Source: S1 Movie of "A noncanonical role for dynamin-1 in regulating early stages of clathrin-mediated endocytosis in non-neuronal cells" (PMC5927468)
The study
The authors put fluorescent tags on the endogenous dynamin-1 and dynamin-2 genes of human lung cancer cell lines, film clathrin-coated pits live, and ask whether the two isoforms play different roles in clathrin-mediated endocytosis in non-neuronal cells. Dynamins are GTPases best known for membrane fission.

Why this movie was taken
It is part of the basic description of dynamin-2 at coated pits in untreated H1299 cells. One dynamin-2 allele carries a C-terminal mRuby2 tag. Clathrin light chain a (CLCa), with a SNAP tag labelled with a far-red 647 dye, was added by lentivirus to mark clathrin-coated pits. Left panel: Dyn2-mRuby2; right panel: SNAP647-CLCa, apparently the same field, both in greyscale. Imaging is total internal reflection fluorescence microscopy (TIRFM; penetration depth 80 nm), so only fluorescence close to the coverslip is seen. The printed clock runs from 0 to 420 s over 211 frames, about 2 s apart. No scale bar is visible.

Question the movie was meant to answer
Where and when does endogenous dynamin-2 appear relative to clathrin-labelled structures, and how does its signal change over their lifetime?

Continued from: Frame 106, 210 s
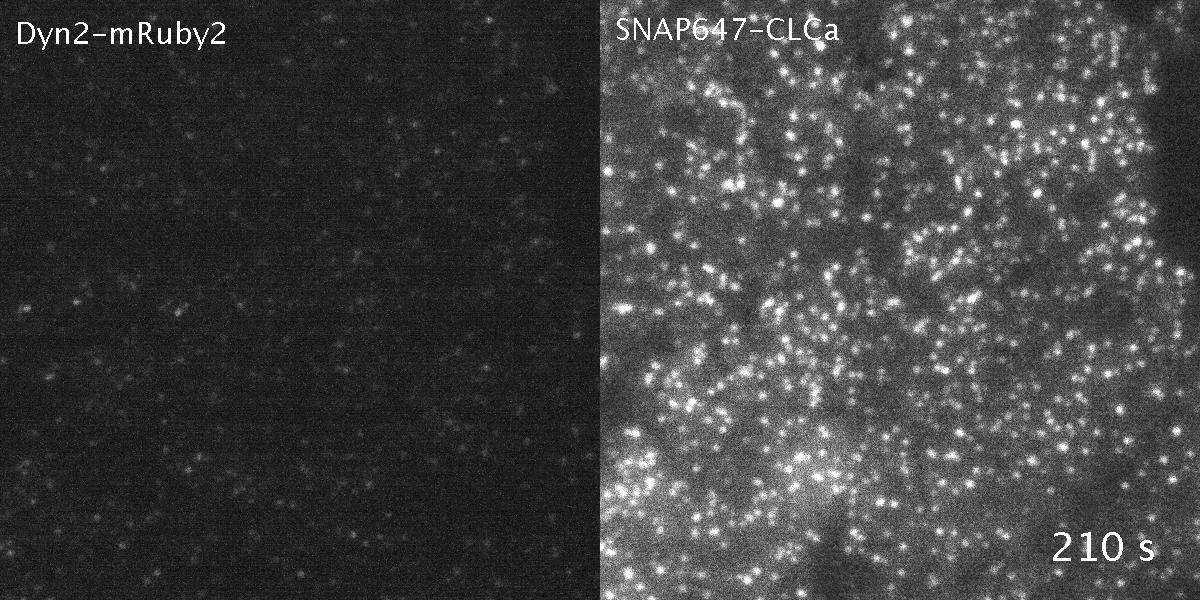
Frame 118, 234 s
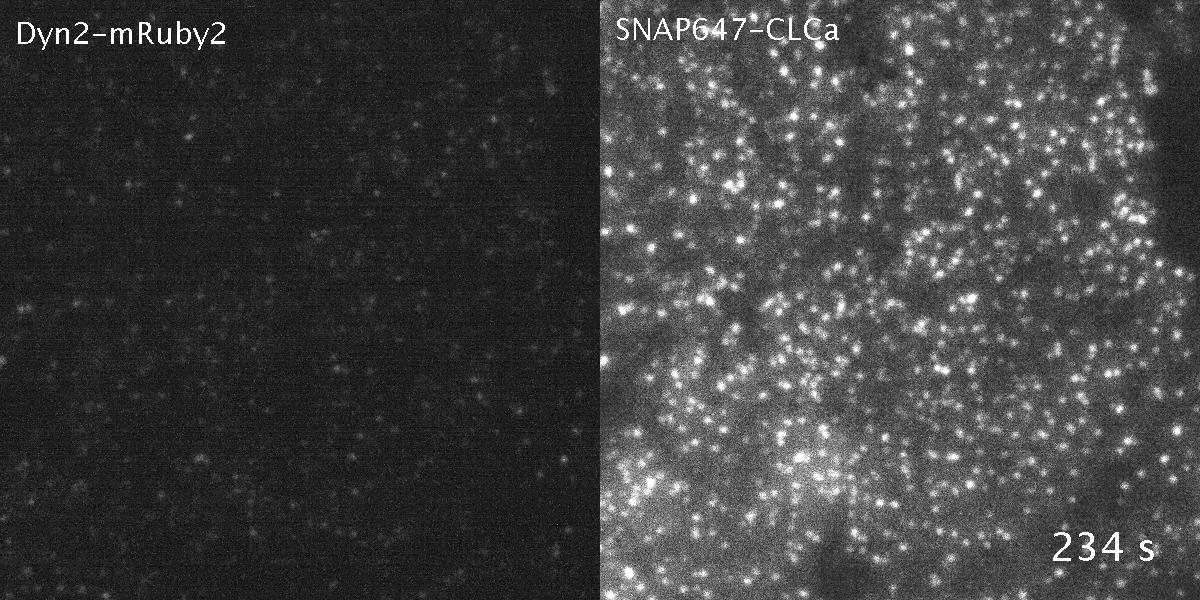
Dynamin-2 keeps marking some long-lived coats. The bright, slightly elongated coat at the left edge carries Dyn2-mRuby2 at 210 s, around 218 and 226 s, and at 234 s, while its CLCa stays high. A hotspot of successive or neighbouring pits, or a stable coat exchanging dynamin, could explain this. In the crowd below the band, by contrast, the strong dynamin-2 signal of 210 s is quickly lost while bright clathrin remains, another visit with no obvious uptake.

In the ring of coats above the band, two neighbours with steady clathrin carry clearer dynamin-2 by 234 s, and faint dynamin-2 also marks the oval group at the band's right end. Their fates are still open.

The thread that joined the curved row of coats near 210 s is lost within several seconds, and the row of separate CLCa puncta remains. With no dynamin-2 burst along it, a passing clathrin-bearing carrier or membrane fold is more plausible than new pits. An isolated coat within the band's left part, faint at about 204 s, strengthens gradually through 218–234 s, probably by adding triskelia, without clear dynamin-2.

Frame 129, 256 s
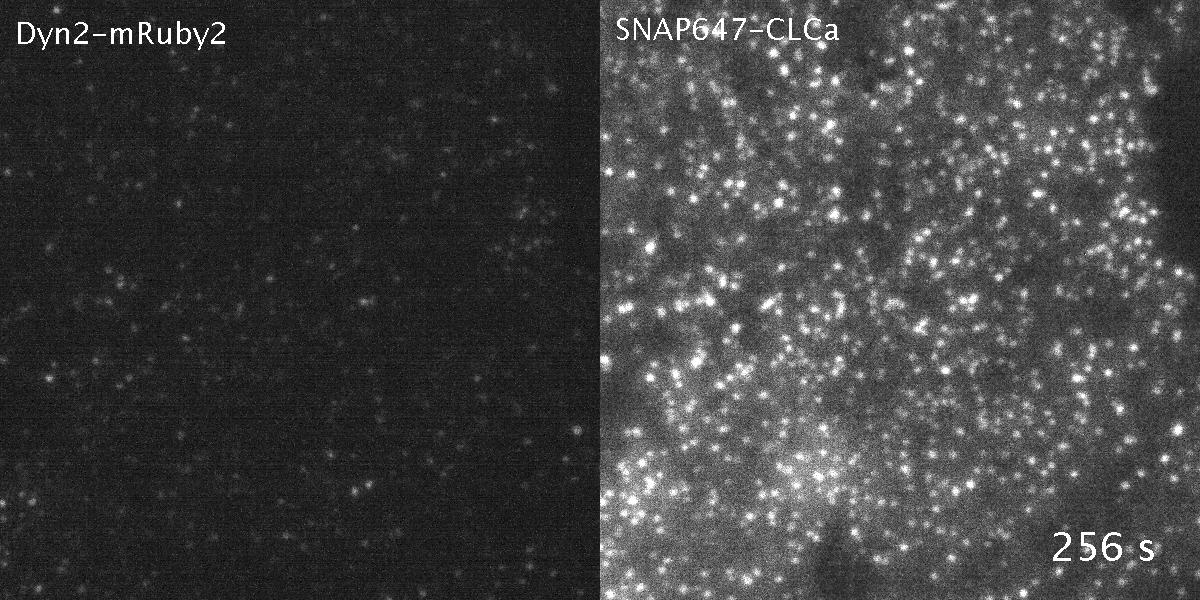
The isolated coat in the left part of the sparse band now sheds part of the clathrin it gained in the last interval. It stays bright to about 246 s, falls by about a third over the next 2–4 s and then holds at that lower level to 256 s, while a second faint punctum becomes visible beside it. An abrupt partial loss fits one pit of a shared site leaving, or partial disassembly. I see no dynamin-2 burst to tie to it, so scission with little tagged dynamin remains possible but unsupported. At the band's left end, one of two neighbouring coats fades between about 248 and 256 s, while the surviving one carries Dyn2-mRuby2 through most of the interval.

Elsewhere dynamin-2 lingers. A bright coat just above the band is marked through several frames from 238 to 248 s and weakly at 256 s without losing clathrin, probably by molecular exchange. Near the lower right margin, one of two isolated coats keeps its dynamin-2 while the other loses it, yet both retain their clathrin. In the lower left, a strengthening coat carries dynamin-2 at 248 and 256 s, again suggesting recruitment before coat loss.

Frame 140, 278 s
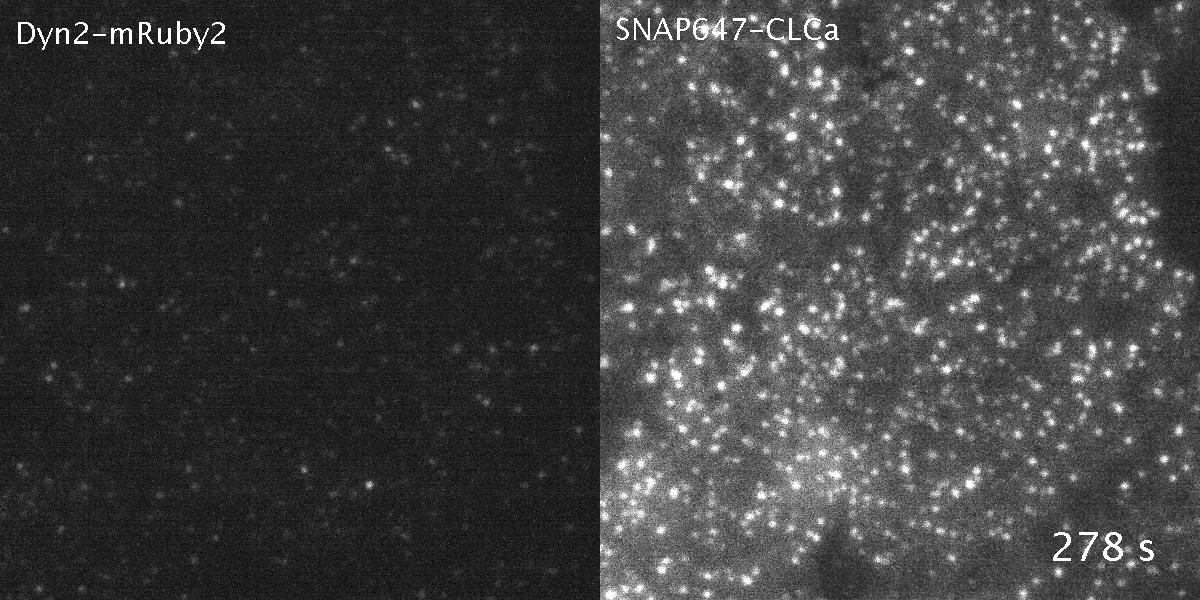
Dynamin-2 leaves some coats and marks others again, with few of these visits ending in clathrin loss. The clearest coupling is at the isolated coat near the lower right margin that kept its dynamin-2 in the last interval. Strong Dyn2-mRuby2 ends at about 262 s, and just then its CLCa falls by about a quarter, stays low to about 274 s and is recovering by 278 s. Scission that spares most of the coat, one pit leaving a shared site, or a coat briefly drawn deeper could explain this; in other cells single coats do persist through scission events [PMC3323523]. By contrast, the cluster near the dark margin loses most of its dynamin-2 spots without losing its coats. A bright lower-field coat marked at 256 s is weak or unmarked at 274 s, then strongly marked at 278 s, which fits exchange or repeated recruitment.

Above the band, one coat gains clathrin and carries dynamin-2 at 278 s. The lower of a vertical pair dims between about 268 and 278 s, without a clear dynamin-2 burst.

Within the band, the coat that had lost part of its clathrin brightens again from about 258 s, and by 264 s it is part of a soft CLCa patch wider than a typical pit, which changes shape. Because the patch forms around a coat already there, several small neighbouring coats or a rearranging flat lattice explain it at least as well as an endosomal carrier.

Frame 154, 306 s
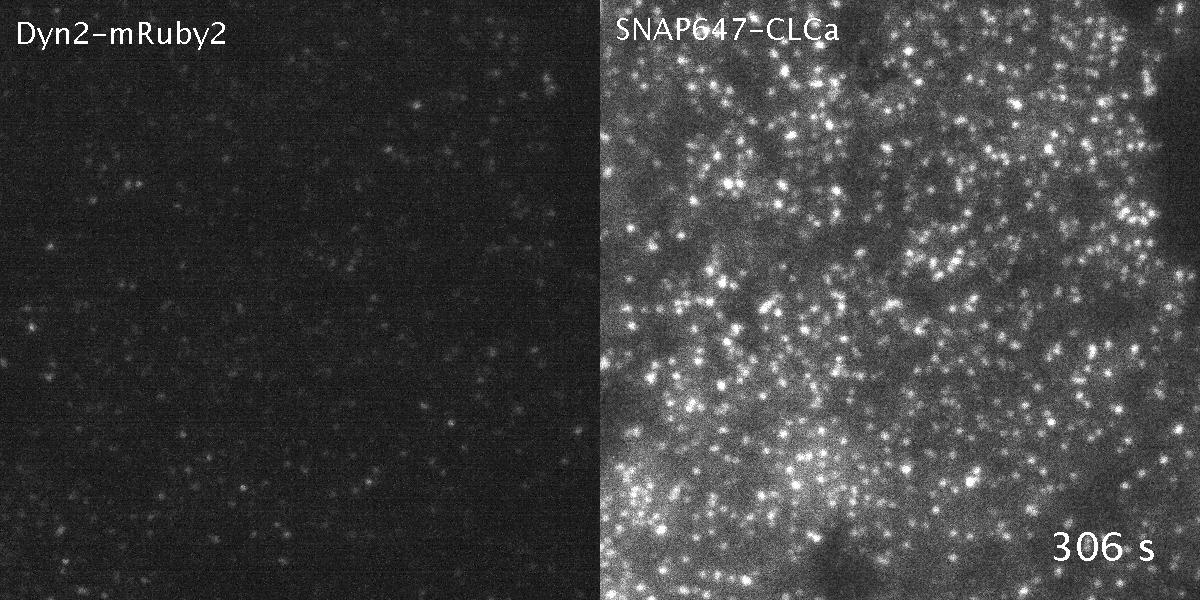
Dynamin-2 continues to mark coats it marked earlier, and dimmer moments often leave them intact. In the lower field, an isolated coat marked at 278 s is marked again at 302 s and not at 306 s, while its CLCa stays bright. Separate visits or continuous exchange of a few molecules would both look like this, because a signal this dim also drops out of single frames by chance. The strongly marked lower-field coat of 278 s also falls to a weak signal within seconds but keeps its clathrin.

Above the band, a bright pair of coats gains dynamin-2 on both members by 306 s, after one appears to add clathrin. In the lower left, another coat brightens from about 292 s and is then marked. Both fit recruitment to growing or mature coats.

The best candidate for completion is a bright coat above the band, faintly marked at 278 s, which fades gradually and has lost about half or more of its clathrin by 306 s. Scission or disassembly could explain this, but a slow fade with weak dynamin-2 argues less strongly for scission than an abrupt drop would. The soft CLCa patch within the band fades where it stands by about 300 s, with faint dynamin-2 over it at about 286–292 s, which suits a group of small coats disassembling or being internalised rather than a carrier moving through.

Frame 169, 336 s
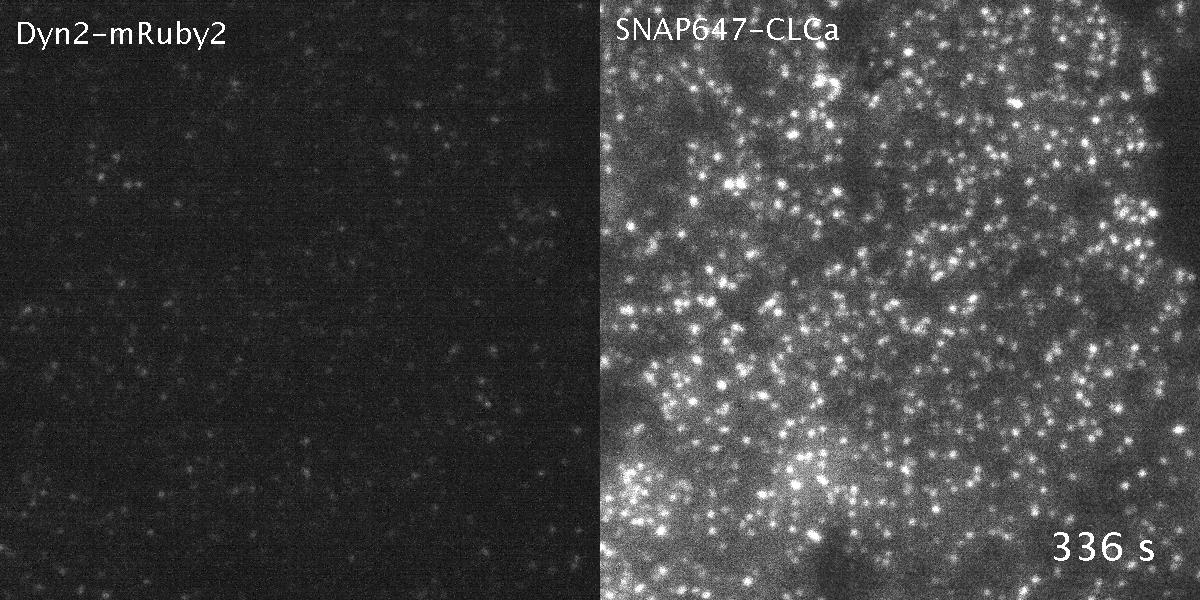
Two coats now follow the classical order, dynamin-2 first and clathrin loss after. The bright lower-field coat carries Dyn2-mRuby2 at 306 and 312 s, keeps strong CLCa to about 316 s, and has lost most of it by 326 s. At the left edge, a compact coat strongly marked at 306 s and still marked at 316 s dims from about 320 s to roughly 60% of its clathrin. Scission and uncoating fit the first; at the second, enough clathrin remains that only part of the coat, or one of two pits, need have left. Just above the latter, the elongated coat gains clathrin from about 316–320 s and carries dynamin-2 from 326 to 336 s, so neighbouring sites remain out of step.

The bright pair above the band carries dynamin-2 at both ends without losing its coats, and a coat in the band's left part loses dynamin-2 but keeps clathrin.

Near the top, an arc of CLCa already visible from about 322 s brightens slowly and then more quickly at about 336 s, with a dynamin-2 spot at it. Growth or crowding of neighbouring pits would explain the slow part; merging pits or a clathrin-bearing carrier crossing them could explain the faster gain.

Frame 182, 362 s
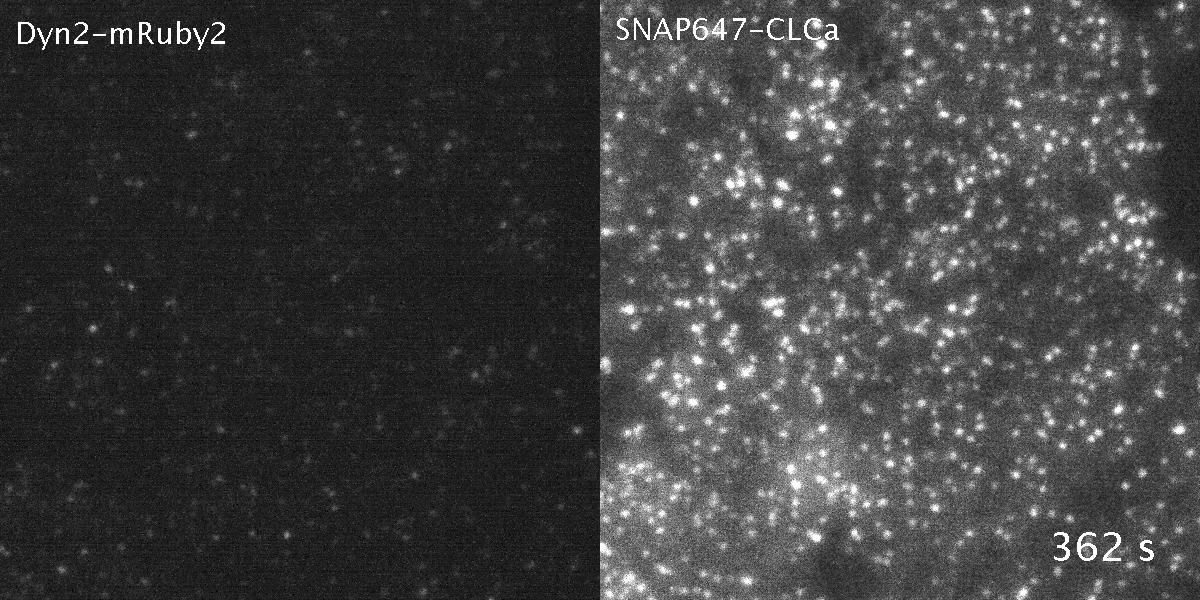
Dynamin-2 can last at one coat or pass through in seconds at another. The isolated coat near the lower right margin carries Dyn2-mRuby2 from 340 to 344 s and again at 358 and 362 s, while its CLCa stays bright. Molecular exchange or repeated recruitment fits better than one scission event. By contrast, a large coat above the band flares with dynamin-2 at 352–354 s, then retains a weaker signal at 362 s, with its clathrin still strong.

Along the band's lower edge, a coat broadens and brightens from about 348–354 s as a new punctum grows beside it, and dynamin-2 marks the group at 362 s. Two adjacent pits are therefore more likely than one enlarging one. The left-side cluster below also gains clathrin, while the lower-left cluster dims after 340 s; crowding hides which pits were internalised or disassembled.

The arc near the top loses most of its extra brightness within about 8 s of its peak at 338 s and shortens into separate puncta, with faint dynamin-2 among them, but the area keeps slightly more clathrin than before. A carrier passing existing, slowly growing pits seems somewhat more likely than a lasting merger.

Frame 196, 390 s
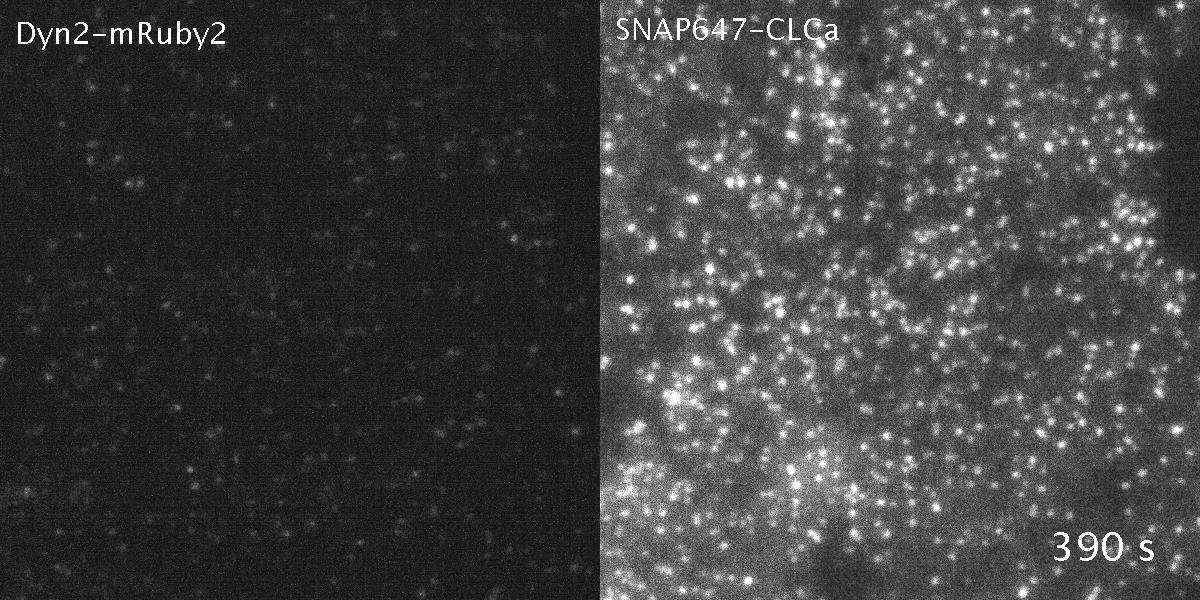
Dynamin-2 again marks coats without settling their fate. The coats on the band's lower edge that broadened earlier stay bright to about 376 s and still show Dyn2-mRuby2 at 372 s. By 388–390 s their CLCa has dipped by only about a sixth and separate neighbouring puncta are visible. That supports several adjacent pits at one site, with loss of some clathrin but no clear completion. By contrast, the large coat above the band that flared at 352–354 s has little dynamin-2 by 390 s but has kept its clathrin, so that burst did not remove it.

The isolated coat near the lower right margin keeps dynamin-2 through several frames to 386 s, then weakens by 390 s with its coat still present, consistent with sustained exchange or repeated recruitment.

Assembly continues: two coats near the left edge strengthen from about 372 s, and clathrin concentrates in part of the left-side cluster from about 380 s, through coat growth or crowding of neighbouring pits.

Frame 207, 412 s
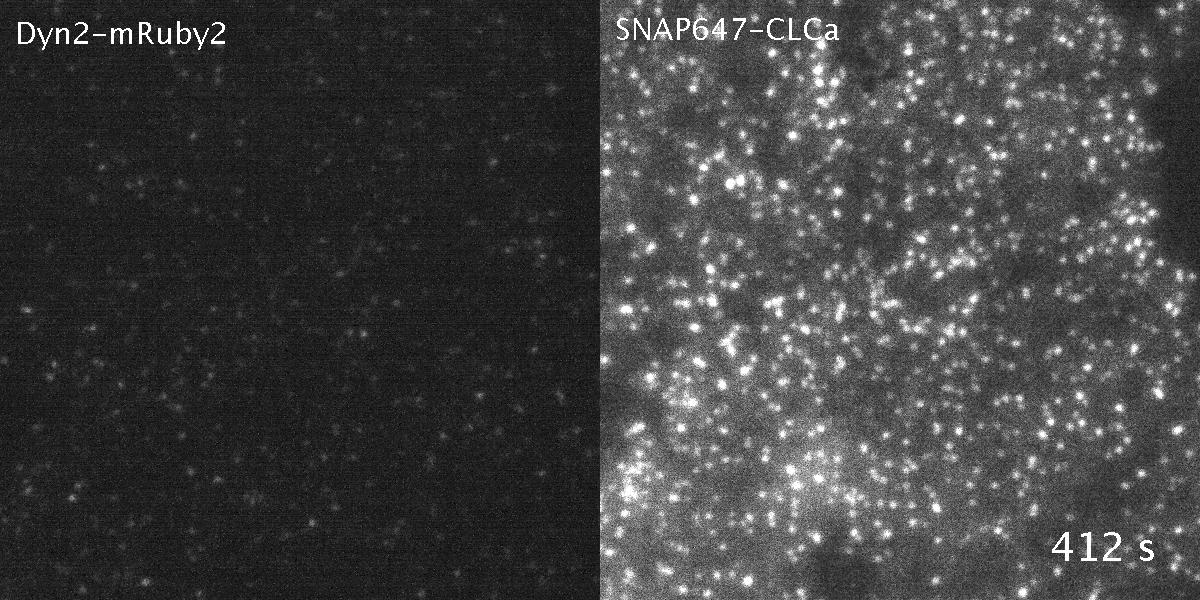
Dynamin-2 still stays at, or returns to, coats that last while leaving others as they shrink. The elongated coat at the left edge carries Dyn2-mRuby2 at 394, 404 and 412 s. Its CLCa strengthens until about 400 s and remains bright at the end, as expected for exchange on a long-lived coat or neighbouring pits. The coat near the lower right margin, weakly marked at 390 s, is marked again at 394 and 404 s with its clathrin intact, supporting repeated recruitment there.

In the ring of coats above the band, one coat marked at 390 s dims gradually from about 398 s, a possible uptake or disassembly. The bright pair just below it keeps strong clathrin although its dynamin-2 weakens. Higher up, the upper coat of a vertical pair fades soon after 390 s; the lower one stays bright and carries dynamin-2 at 412 s.

The concentrated patch in the left-side cluster spreads into separate puncta, favouring crowded neighbouring pits over one growing coat. Clathrin meanwhile builds in the lower-left cluster, with dynamin-2 spots nearby.

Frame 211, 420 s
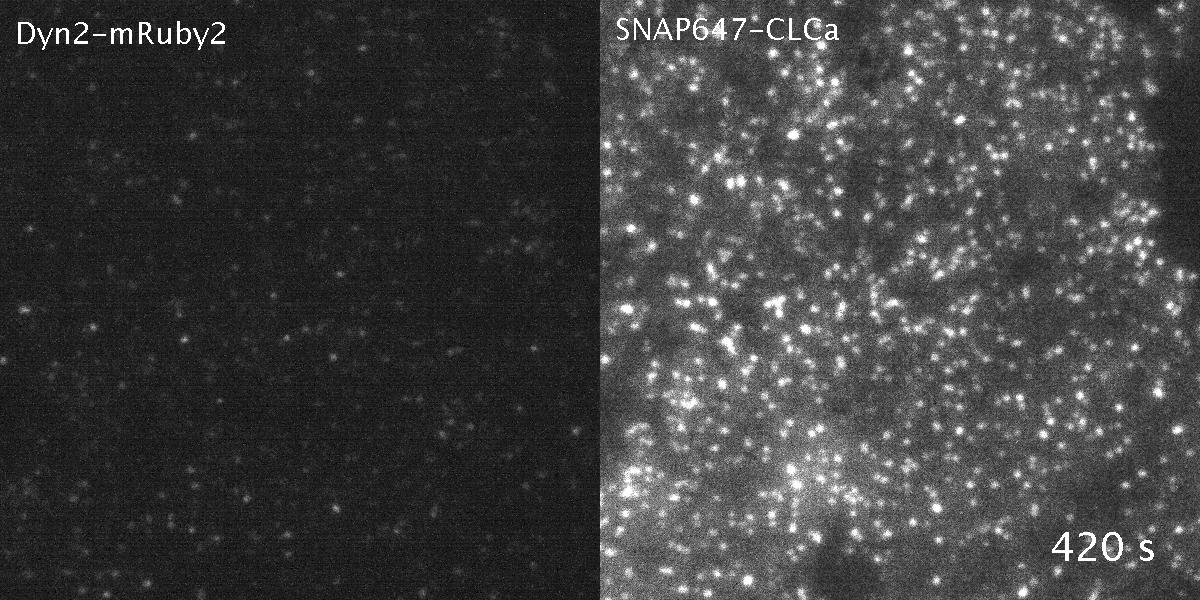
Dynamin-2 again joins coats that are still gaining clathrin and leaves others intact. An isolated coat above the band carries Dyn2-mRuby2 at both 412 and 420 s while its CLCa brightens slightly over those 8 s, probably by adding triskelia or merging with a close neighbour. In the lower field, a bright coat newly acquires dynamin-2 by 420 s, whereas another bright one loses it without losing clathrin. The elongated left-edge coat keeps both proteins. Near the top, several CLCa puncta in a column dim; a coat there carries weak dynamin-2 at 412–414 s before dropping at 418 s, while others dim with none clear, so uptake and disassembly remain indistinguishable.

Across the movie, dynamin-2 is on coats at every stage. When about 570 newly formed coats are averaged, it rises in step with clathrin from the start. In the last half minute of about 570 bright coats it stays roughly level, then rises by about a third some 4 s before the clathrin drops, and is lost with the coat. This supports recruitment well before the final scission step with a modest extra load at it. Individual peaks are poor predictors: only about 3% of the strongest bursts are followed within seconds by loss of more than half the clathrin, no more than at equally bright coats without one. The average cannot show what early dynamin-2 does, and uptake was not imaged.

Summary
This H1299 cell runs hundreds of clathrin-coated pits on separate schedules, and dynamin-2 is on them through most of their lives. Adaptors recruit clathrin into a growing, curving coat. In other work, dynamin assembles at the neck and its GTPase activity drives scission, after which the vesicle uncoats. From 0 to 420 s, coats formed, grew and disappeared while their number stayed broadly similar, falling by less than a tenth. Dyn2-mRuby2 was dim and flickering, and its visible spots fell by about a fifth, probably through bleaching. Several coats showed the classical ending, a short dynamin-2 burst and then abrupt clathrin loss: at 20–24, 32–38, 56–62, 60–66 and 68–74 s, some leaving a residue. Others lost only part of their clathrin, as at 40–60, 150–154 and 262–274 s. Many marked coats stayed intact, including one that flared at 352–354 s. The elongated left-edge coat carried dynamin-2 at 210, 336 and 420 s while keeping its clathrin. These patterns fit scission and uncoating at some sites, though uptake was never measured.

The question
The movie answers this well on average, less well for single pits. Where: about 88% of the brighter dynamin-2 spots sit on clathrin, against 7% by chance. In single frames more than half of the clear coats carry dynamin-2 above background, and about 80% do when 22 s are averaged. When: in about 570 newly formed coats it rises in step with clathrin from the start. How it changes: in the last 30 s of about 570 bright coats it stays roughly level, rises by about a third some 4 s before clathrin drops, and is lost with the coat. This is recruitment throughout coat growth with a modest terminal peak, similar to the low flicker and final burst seen for dynamin-1 in fibroblasts [PMC3323523] and to dynamin on growing coats in other cells [PMC2731173], but with a smaller burst. Bleaching, a tag on one allele only, and alignment to clathrin loss instead of scission could all flatten the peak.

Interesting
First, dynamin-2 stays with the same coats while flickering. Of sites bright at one moment, about half are still marked 20 s and even 60 s later, against 5–7% by chance, and most drop-out happens between successive frames. Continuous exchange of few molecules fits better than distinct departures and returns; noise in so dim a signal explains part of it. Confidence is high for the persistence, low for the cause. Brighter tags, faster imaging and photobleaching recovery would separate these.

Second, a dynamin-2 burst does not forecast coat loss. About 3% of the strongest bursts were followed by loss of more than half the clathrin, the same as at equally bright coats chosen at random. Conversely, about one in six coats that disappeared showed no clear dynamin-2 in the last 16 s. Scission that spares the coat, which other work has seen [PMC3323523], abortive attempts, exchange on plaques and untagged dynamin-2 are all possible. In the companion film tagged dynamin-1 is visible at only about 1% of coats, so substitution by it looks less likely, although a weak tag could hide it. A pH-based scission assay with all dynamin-2 alleles tagged would test this. Confidence in the statistic is moderate.

Third, a thin clathrin thread briefly joined an existing row of coats near 210 s, and an arc near the top peaked at 338 s and faded within about 8 s. Passing clathrin-bearing endosomal carriers are possible, with low to moderate confidence. AP2 should be absent from such carriers, so co-imaging AP2 with an endosomal marker would test this.

